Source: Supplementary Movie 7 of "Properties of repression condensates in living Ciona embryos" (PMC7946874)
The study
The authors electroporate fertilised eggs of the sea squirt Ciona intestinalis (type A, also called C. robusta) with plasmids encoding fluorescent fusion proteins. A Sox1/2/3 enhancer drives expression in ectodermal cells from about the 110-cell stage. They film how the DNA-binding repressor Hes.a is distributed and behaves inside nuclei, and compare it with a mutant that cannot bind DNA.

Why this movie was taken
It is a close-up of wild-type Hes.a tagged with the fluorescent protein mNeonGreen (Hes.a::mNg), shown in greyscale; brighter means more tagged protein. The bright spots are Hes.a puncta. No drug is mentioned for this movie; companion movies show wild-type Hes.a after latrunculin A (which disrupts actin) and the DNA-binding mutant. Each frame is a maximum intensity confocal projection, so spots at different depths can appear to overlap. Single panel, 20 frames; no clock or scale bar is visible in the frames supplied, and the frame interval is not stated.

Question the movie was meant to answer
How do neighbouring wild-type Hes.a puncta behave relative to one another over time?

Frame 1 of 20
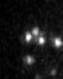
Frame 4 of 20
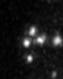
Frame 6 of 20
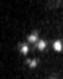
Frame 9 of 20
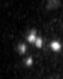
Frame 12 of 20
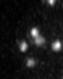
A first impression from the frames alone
A faint satellite seems to approach, dock and be absorbed by a large Hes.a punctum. Seen: a separate faint patch lies beside the punctum at frames 1-2, becomes an attached arm at frames 3-4, the whole body turns diffuse at frame 5, and a compact body without the arm is present at frame 6. The notes record the lobe and its loss; the added point is that the faint patch can be followed before attachment. Inference: small-scale capture or fusion, making this the strongest candidate exception to the no-fusion reading. Fusion could be allowed for small, weakly tethered hubs but blocked between large hubs on separate loci.

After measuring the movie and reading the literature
Apparent spot capture is probably changing spot outlines
A faint bulge beside one bright repressor spot in a sea squirt nucleus seems to be swallowed, but it never appears as a separate object, all five spots in the view gain and lose similar bulges, and the film cannot measure so small a gain in brightness.

The decisive test, three-dimensional signal before and after contact, cannot be run on this projected, display-scaled film. There is one candidate event, at one of five tracked puncta, and no second untreated close-up.

Can a large wild-type Hes.a hub swallow a small one, though large hubs touch without fusing? At the right-hand trio member there is indeed extra light in frames 1, 3 and 4, a dim broad body in frame 5 and a compact one in frame 6. The frame-4 arm is strong, fourth of 100 punctum-frames.

The story built on it is weaker. In frame 1, where the patch should be most separate, there is only a shoulder; a compact body of the fitted size and distance would have been resolved in 23 of 25 simulated trials. In frame 2 the fitted component lies on another side. Resolution cannot decide frames 3-4, because the same search misses a 10% body at 6 pixels every time.

Nor is the behaviour special. Lobes are flagged in 67 of 100 punctum-frames and on all five puncta, and the target has them again from frame 7. The isolated punctum has an equally long same-side run. These lobes are mostly not simple noise: simulated round spots give them in 2 of 25 trials.

Brightness leaves the question open. The target's core rises 6% and its total 5%. Against my reading, only 9 and 5 of 64 other windows reach those ratios. But in the same frames three of the other four puncta gained more total signal, and a 7-15% gain would be detected only 14-56% of the time. The latrunculin film shows that a near-equal fusion is unmistakable, which says nothing about small ones.

I therefore favour short-lived changes of outline or projected light (about 75%). The cause is untested: movement during stack acquisition, material at another depth or true deformation. Weak persistence of lobe direction (p=0.043) means some of this is real structure. Capture stays possible at about 10%, and the wider size rule is untested.

The source paper shows this field, including the arm, in Fig. 6b without comment, and says unperturbed fusions were not detected, inferring only occasional ones. Fig. 5 does not address it. The nearest opened parallel outside is telomere condensates, which are tethered, rarely meet and merge when brought together. Nothing new is established; raw stacks from many nuclei would be needed.

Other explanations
1) Capture or fusion of a small body into R (about 10%). For: strong frame-4 arm, compact frame 6, total-signal ratio 1.05 high in the null (5/64). Against: no resolved body in frame 1, where the search had 23/25 power; the side changes in frame 2; three of four other puncta gained as much or more total signal in the same frames; lobes return from frame 7. A 7-15% gain cannot be excluded.
2) A dim body at another depth passing near R and the top punctum (about 12%). For: the frame-1 patch is fitted to both; the top punctum carries an upper-right component in frames 5-7. Against: linking frames 4 and 5 needs a jump of nearly 10 px, against a mean step of 2.5 px. Needs unprojected stacks.
3) Loss to nucleoplasm (about 3%). For: exchange is known, recovery in 15-30 s. Against: slower than the change seen; background is uninformative.
4) Pixel noise, splicing or bleaching alone: disfavoured. Round spots with noise rarely mimic lobes (2/25); no duplicated frames; mean brightness steady in frames 1-6.

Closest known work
PMC7946874 (source, opened) is nearest: same puncta, no wild-type fusion detected, occasional fusion inferred. Left as new would be small-body capture and a size rule, neither demonstrated here.
PMC8988007 (opened at coalescence passages): tethered telomeres, one possible coalescence in 60 cells over 1 h, but merging when brought together; same tethering idea, different protein and cells.
PMC13643503 (opened at selected passages): single-looking BRD4 foci resolve into smaller droplets resisting coarsening; possible analogue of lobed puncta, in human cells.
PMC6307861 (opened at selected passages): Zelda and Bicoid hubs in fly embryos; no hub merging in the passages returned.
PMC8613291 (search abstract only, not opened): simulated chromatin slowing nucleolar coalescence.

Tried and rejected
Tests the claim needs: (1) 3D integrated signal before and after: cannot be run, only projections exist. (2) Fates of small bodies in many nuclei: cannot be run, one untreated wild-type close-up. (3) Signal gain in projection: run, underpowered. (4) Resolved body before contact: run, negative; powered for frame 1, not for frames 3-4.
Dropped from my first draft: the label "artefact" and wording that implied noise, because synthetic round spots give lobes in only 2/25 trials; and use of "no resolved body" as evidence in frames 3-4, because that search misses a 10% body at 6 px in 25/25 trials.
Limits: the synthetic spots use Gaussian bodies, an assumed noise model and a slightly simpler fit without neighbours, so crowding could still create false lobes; the 64 null windows overlap; the movie is display-scaled with some saturation. The Movie 7 excess of side bodies over Movies 8 and 9 was not pursued.

